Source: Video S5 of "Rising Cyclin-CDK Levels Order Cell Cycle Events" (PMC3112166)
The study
Clb2 is a mitotic cyclin that activates the cyclin-dependent kinase (CDK). The authors vary Clb2 level in living Saccharomyces cerevisiae and ask how it affects the timing of mitotic events in single cells.

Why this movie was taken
It belongs to the part testing altered Clb2 expression in freely cycling cells. The endogenous CLB2 gene is replaced by CLB2 under the galactose-inducible GALL promoter; the other mitotic cyclins are intact. In galactose, Clb2 protein is a few times the normal level in asynchronous cells. Green is Tub1-GFP (tubulin, marks spindles); red is Htb2-mCherry (histone H2B, marks nuclei); overlap looks yellow to orange. The matching still figure overlays these on phase contrast, which appears to give the grey-white cell outlines here. One panel, a single field. Cells are on agar at 30°C, one frame every 3 min, 99 frames (about 4.9 h). No printed clock or scale bar; no wild-type control in this file.

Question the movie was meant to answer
When Clb2 is expressed from GALL, how do budding, the spindle and the nuclei behave over successive cell cycles?

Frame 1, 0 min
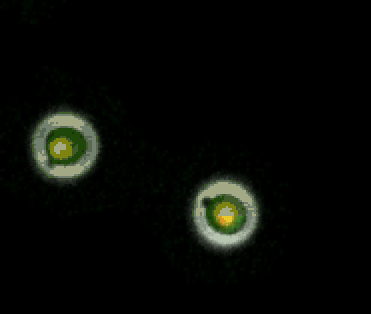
Each of these two budding yeast cells looks like an unbudded cell in interphase: it has one compact Htb2-mCherry nucleus, Tub1-GFP spread through the cytoplasm and no bar-shaped spindle. G1 is the simplest reading, but a single frame cannot show whether the DNA has already replicated. A small bud hidden above or below the cell, or a short spindle seen end-on, can't be excluded, and the frame is too coarsely compressed to place a spindle pole body at the nuclear edge.

In a normal cycle, G1 cyclins with CDK trigger budding, B-type cyclins drive DNA replication, and mitotic cyclins, chiefly Clb2, promote spindle assembly and elongation while turning bud growth from the tip to the whole surface. The nucleus divides through the bud neck without its envelope breaking down. The APC then destroys Clb2, which helps CDK activity fall so that the spindle disassembles, the cells separate and a new cycle can begin.

Here GALL replaces CLB2's own cell-cycle-regulated promoter, so transcription should continue even in G1, leaving Clb2 control largely to proteolysis. The experiment asks whether a few-fold excess shifts budding, spindle formation, nuclear division or mitotic exit, and whether cycles still repeat. A single frame cannot show timing, and this file has no wild-type control.

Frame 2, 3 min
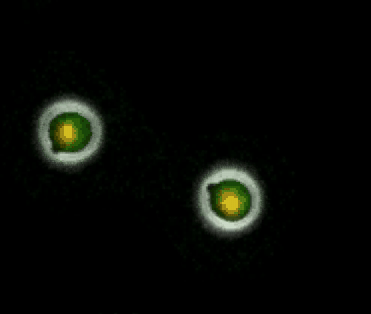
Both cells remain unbudded, each with one compact nucleus. Neither has made a visible bud, a bar-shaped spindle or a second Htb2-mCherry mass, and three minutes is a small part of a yeast cycle, so this says little yet about whether constitutive CLB2 transcription shifts the timing.

Both cells show a central peak of overlapping tubulin and histone signal. Short microtubules at the spindle pole body could contribute to it, but so could a diffuse tubulin pool over the nucleus.

Each cell also keeps a small dark notch at its edge, where Tub1-GFP is weak. It could be a birth or bud scar, a vacuole or an incipient bud site. If it is a bud site, growth should soon emerge there.

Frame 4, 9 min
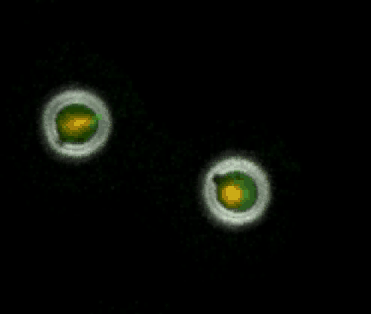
The cell farther from the field centre is probably assembling a mitotic spindle, although no bud is visible. Over six minutes its round nucleus becomes elongated, from nearly circular at 3 min to almost twice as long as wide at 9 min, and the brightest Tub1-GFP draws out into a streak along the same axis. A nucleus stretched by a spindle inside an intact envelope would look like this. At 9 min a small Tub1-GFP spot lies at the cell edge in line with the streak, perhaps the end of a cytoplasmic microtubule reaching from a spindle pole body to the cortex, but it appears in only one frame. Cytoplasmic microtubules pulling on an undivided nucleus remain an alternative.

The other cell keeps a round nucleus, with extra Tub1-GFP beside it at 6 and 9 min, perhaps microtubules seen at an angle. Focus seems to have shifted, so finer comparisons are unsafe.

The dark notches have not grown out, which weakens the incipient-bud idea without excluding it. Neither nucleus has divided.

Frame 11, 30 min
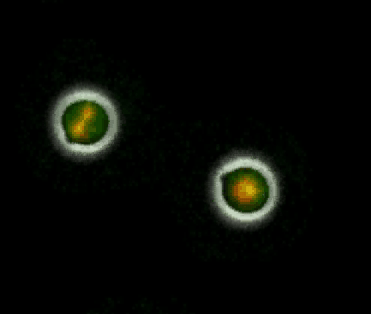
The cell farther from the field centre divides its nucleus inside an apparently unbudded body, so spindle elongation and chromosome segregation have gone ahead without a visible bud. A tubulin bar spans the nucleus at 12 min, the Htb2-mCherry begins to split into two lobes by 15-18 min, and by 24-27 min the masses sit at opposite ends of a thin Tub1-GFP bridge, as in anaphase.

The spindle also swings repeatedly and is still intact at 30 min. Without a bud and neck to capture astral microtubules, it may lack a stable orientation. Excess Clb2 could explain the uncoupling in two ways. In other yeast work, mitotic B-type cyclins shut off the SBF-driven transcription of G1 cyclins that triggers budding [PMC2797597]. Cells without a bud also normally delay mitosis through Swe1, which phosphorylates CDK, and mutants lacking this morphogenesis checkpoint divide their nuclei in unbudded bodies [PMC7876276]; extra Clb2-CDK might overpower that brake. Neither pathway is reported here, and a bud hidden above or below remains possible.

The other nucleus is undivided. Tubulin gathers along one side at 24-27 min, possibly a short spindle. Neither notch has grown out.

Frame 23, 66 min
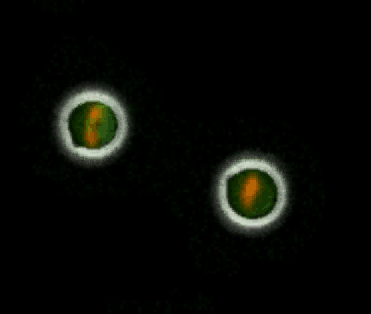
The cell farther from the field centre is held in a long anaphase. Its two Htb2-mCherry masses stay at opposite ends of the cell, and a Tub1-GFP bridge still joins them at 48-54 min, about half an hour after the nucleus began to split. The whole axis keeps turning, as expected of a spindle with no neck to anchor it.

Two brakes on mitotic exit could explain the delay: excess Clb2 keeping CDK active, or the spindle position checkpoint, which in other yeast work delays mitotic exit while anaphase stays within the mother and no pole has passed through the neck [PMC1459270]. This movie can't separate them. At 66 min the bridge is dimmer but can still be traced from mass to mass, so the spindle has not clearly begun to disassemble.

The other cell keeps a compact nucleus until 60 min, then its chromatin lengthens at 63 min and forms a bar at 66 min with tubulin along it, probably entering anaphase, also without a visible bud. Neither cell has budded or divided.

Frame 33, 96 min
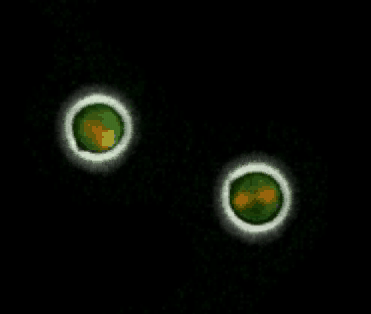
Both cells have now segregated their chromosomes inside a single unbudded body. In the cell nearer the field centre, the chromatin bar resolves into two lobes by 81 min and two separate Htb2-mCherry masses by 84 min, confirming anaphase. Its axis swings roughly a quarter turn, again as if no neck anchors the spindle. No Tub1-GFP bridge crosses the clear gap between the masses at 84-90 min, so this spindle has probably broken down only about 20 min after the chromatin began to stretch; a thin or tilted spindle could still be missed. The link that appears at 93-96 min carries histone as well as tubulin while the masses draw closer, so it is probably nuclear material rather than a persisting spindle.

The farther cell keeps a bent Tub1-GFP bar until 75 min and shows no bridge from 78 min, about an hour after its anaphase began. The two budless spindles therefore last for very different times, so the missing bud alone need not set how long a spindle persists. Spindle loss in each probably follows a fall in CDK activity, which is not reported here. In the farther cell the masses lie closer together by 96 min, and Tub1-GFP is strong over one of them from 87 min, possibly microtubules gathered at its pole, though compression makes this patch blocky. Neither cell shows cytokinesis.

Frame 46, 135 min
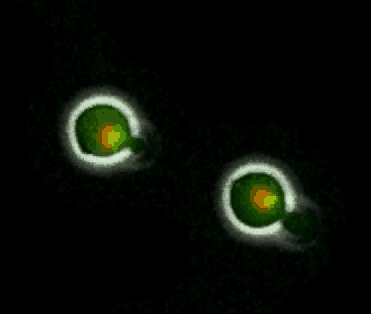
Both cells finally bud, after their chromosomes have already segregated, so the usual order is reversed. Buds begin to emerge by about 114 min and are clear by 123 min. Each grows away from the dark notch, which rules the notches out as these bud sites. G1 cyclin-CDK was probably able to trigger budding once Clb-CDK activity had fallen at mitotic exit.

Neither body divided first. The two Htb2-mCherry masses come together into one by 108 min in the cell nearer the centre and by 114 min in the other. Each cell has probably kept both chromosome sets. Collapse of a still-continuous nucleus after spindle breakdown would explain this, but two overlapping nuclei can't be excluded. The farther cell's masses separate again at 102 and 108 min, so their approach at 96 min was not the final collapse.

By 111 min, just before a bud can be seen, Tub1-GFP already brightens on the side of each nucleus that faces the future bud, and it stays mostly on that side afterwards. Microtubules at the spindle pole bodies are probably being captured at the polarised site as it forms. No histone has entered either bud.

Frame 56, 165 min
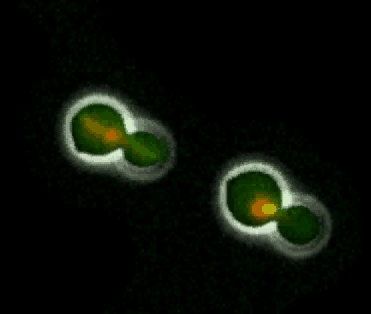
Both cells now run a cycle in the usual order, with the bud first and the spindle using its neck. The buds enlarge and round up. In the cell with the larger bud, the nucleus moves right up to the neck by 156-162 min, its tubulin-rich side usually leading, and cytoplasmic microtubules captured in the bud probably pull it there. In the other cell the nucleus keeps its tubulin toward the bud but stays within the mother until 162 min, when a Tub1-GFP streak reaches from it toward the neck.

That second cell has probably just entered anaphase. Its nucleus is compact at 162 min, but by 165 min the chromatin is drawn out along the mother-bud axis and a Tub1-GFP streak continues through the neck into the bud. Little histone signal is visible in the bud, so its streak could include astral microtubules. This anaphase comes about 50 min after budding began, and its alignment supports the idea that the earlier swinging reflected a missing neck.

The other nucleus pokes toward its neck at 159 min but stays undivided. If each cell kept both chromosome sets, extra spindle poles might be present; separate spindles can't be resolved here.

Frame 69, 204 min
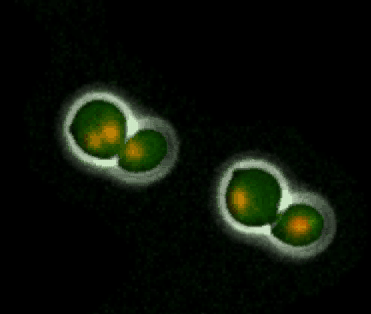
Both cells complete a bud-directed anaphase and deliver chromosomes to their daughters, but only one shares them evenly. In the cell that was undivided at 165 min, chromatin enters the neck at 171 min and stretches across it by 174-177 min. By 183-189 min a Tub1-GFP bridge joins masses in mother and bud, and by 192 min it is gone. Mother and daughter then carry similar amounts of Htb2-mCherry signal.

That is about 20 min from anaphase to spindle loss, close to the time after which this same cell lost its visible bridge when it had no bud, and much shorter than the hour-long budless spindle of the other cell. The neck alone therefore does not account for the timing, and the spindle position checkpoint remains only one explanation for the long case.

The other cell puts one Htb2-mCherry mass in its bud by 168-171 min. The histone left in its mother draws out again across the cell and shows two lobes by 180-186 min, with tubulin along it, perhaps a second spindle that never used the neck. The mother keeps roughly three times the histone signal of its daughter. This uneven share supports retained extra chromosomes, from two nuclei or extra spindle poles, though focus makes it approximate.

By 204 min the cytoplasms look separated at both necks, suggesting cytokinesis. No new bud is visible.

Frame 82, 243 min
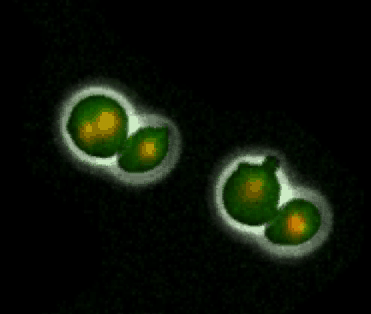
The mother that divided normally starts its next cycle in the usual order, budding before any new nuclear division. Its nucleus leaves the far cortex and recentres by 210 min, as expected once the anaphase spindle is gone. The cortex then bulges at 222-231 min, and a bud is emerging by 237 min and clear by 243 min, roughly 45 min after spindle loss. The nucleus remains single and undivided. So GALL-CLB2 still permits G1 cyclin-driven budding, probably because proteolysis lowered Clb2 enough at mitotic exit.

In the other pair, the daughter draws out a point at its pole opposite the mother by 243 min, possibly an incipient bud. Its mother has no visible bud despite being larger, so size alone is not what limits budding. Its two histone lobes blur together at 210-216 min and separate again from 222 min, leaving two nuclei or one lobed nucleus possible. Tubulin overlap over them is strong at 243 min and could include spindle microtubules, but no bar is resolved, so a second budless mitosis can't be claimed.

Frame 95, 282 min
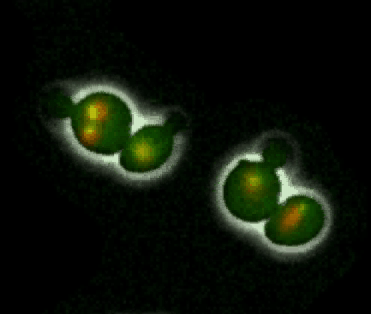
Three of the four cells now follow the usual order, budding with their nuclei not yet divided. The daughter's point at 243 min was an incipient bud, clear by 264 min. Its two-lobed mother bulges at about 264 min and has a distinct bud by 270 min, later than its daughter, although in other yeast work the smaller daughter normally spends longer in G1 [PMC2756959]. From 270 min each of the mother's histone masses carries its own tubulin focus, largely toward the bud. This favours two nuclei, each with at least one spindle pole body, though one lobed nucleus remains possible.

The exception is the daughter of the cell that divided normally. It is still unbudded about 90 min after spindle loss, yet it has probably built a short spindle. Its chromatin lengthens from 255 min to about twice its width at 267-270 min, with Tub1-GFP at both ends at 258 min and at alternating ends afterwards. The nucleus rounds up at 276 min and lengthens again by 282 min on a turned axis, as if the spindle is unanchored and tilts. This resembles the budless mitosis of the starting cells, but the nucleus hasn't divided. Perhaps Clb2 outpaces the G1 cyclins in this daughter. Small size is not an obvious reason, since it was the larger of the two daughters at separation and the other has budded under the same promoter.

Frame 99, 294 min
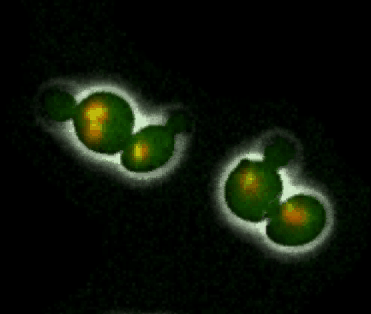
None of the four cells enters anaphase in these 12 minutes. The three buds enlarge slightly and still receive no Htb2-mCherry, so budding remains ahead of nuclear division in those cells.

The unbudded daughter's chromatin shortens gradually, from about twice as long as wide at 282 min to about 1.4 times by 291-294 min, while its axis turns, and tubulin overlap is on the opposite side at 294 min. A short, unanchored spindle tilting out of the plane could do this, as could cytoplasmic microtubules tugging an undivided nucleus. About 100 min after spindle loss it has neither budded nor divided, so a budless mitosis remains unproven here.

In the two-lobed mother, the histone masses draw together and their tubulin-rich regions nearly join by 294 min, which weakens my case for two nuclei; one lobed nucleus fits about as well. Its daughter's nucleus sits away from the bud, with a short tubulin streak at 294 min that may be a spindle, so bud-directed positioning has probably not begun there.

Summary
Budding yeast normally bud first, then align the spindle through the neck and divide the nucleus. G1 cyclins drive budding and mitotic cyclins drive the spindle. Here both starting cells reverse that order. The farther cell segregates its chromosomes without a visible bud from about 15-18 min and keeps a swinging spindle until about 75 min. The cell nearer the centre does the same from 63-66 min, with two separate masses by 84 min and no visible tubulin bridge between them at 84-90 min. Neither body divides. Their histone masses come back together by 108-114 min, probably after spindle breakdown. Tubulin gathers toward the future bud sites by about 111 min, and buds emerge from about 114 min.

The next cycle runs in the usual order. Spindles pass through the necks at about 165-189 min, and the cytoplasms look separated by 204 min. One pair shares its histone about evenly, while the other mother keeps a two-lobed mass with roughly three times her daughter's signal. By 294 min three of the four cells have budded with nuclei undivided. One daughter has neither budded nor divided, though its nucleus stretches and turns as if around a short spindle. GALL-CLB2 should be transcribed throughout, so proteolysis probably lowers Clb2 enough for cycles to repeat.

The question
Partly answered. Cells with GALL-CLB2 can uncouple mitosis from budding yet still cycle. Both first anaphases occur without a visible bud (12-30 and 63-84 min), and buds follow at 114-135 min. The second divisions go through necks (165-204 min), and three cells then bud before nuclear division (231-294 min). So the reversal was not permanent, and the movie shows no lasting mitotic arrest.

It does not show that Clb2 caused the reversal or the delays: there is no wild-type control, Clb2 is not measured, the starting cells' history is unknown, and only two lineages are followed. Excess Clb2 could act by repressing G1 cyclin transcription [PMC2797597] or by overpowering the Swe1 morphogenesis checkpoint, whose loss lets unbudded cells divide their nuclei [PMC7876276]; nothing here separates these. A hidden first bud is unlikely but can't be excluded.

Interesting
1. Segregated chromosomes apparently reunite in one body (96-114 min), and one mother later keeps two lobes with about three times the histone signal of her daughter (180-207 min), as expected if an extra chromosome set stayed behind. The other pair shares about evenly. Reunion is fairly clear; ploidy is a guess, because focus and compression make the signal approximate. Test with a nuclear envelope marker, a spindle pole marker and a tagged chromosome.

2. The two budless spindles differ. One bridge lasted about an hour after anaphase onset, while the other cell's was no longer visible about 20 min after its chromatin stretched, similar to that cell's later bud-directed division. The spindle position checkpoint may have held the first cell, but a missing bud did not always give a long anaphase; variable Clb2 is another explanation, and a dim spindle could have been missed. Confidence is low, from one cell each. Delete BUB2 or KIN4, and follow Cdc14 release and Clb2 level.

3. The reversal affected small starting cells, which grew by about a third in diameter before budding, and one daughter stayed unbudded for about 100 min after spindle loss. Clb2 may outpace G1 cyclins in small or newborn cells, but that daughter was the larger of the two at separation and the smaller one budded, so size alone does not explain it. A long G1 is also normal for daughters in other yeast work [PMC2756959], although its apparent spindle argues against a simple G1 delay. Confidence is low. Sort cells by size, measure Clb2 and Cln2 in single cells, and test whether extra CLN2 restores the order.

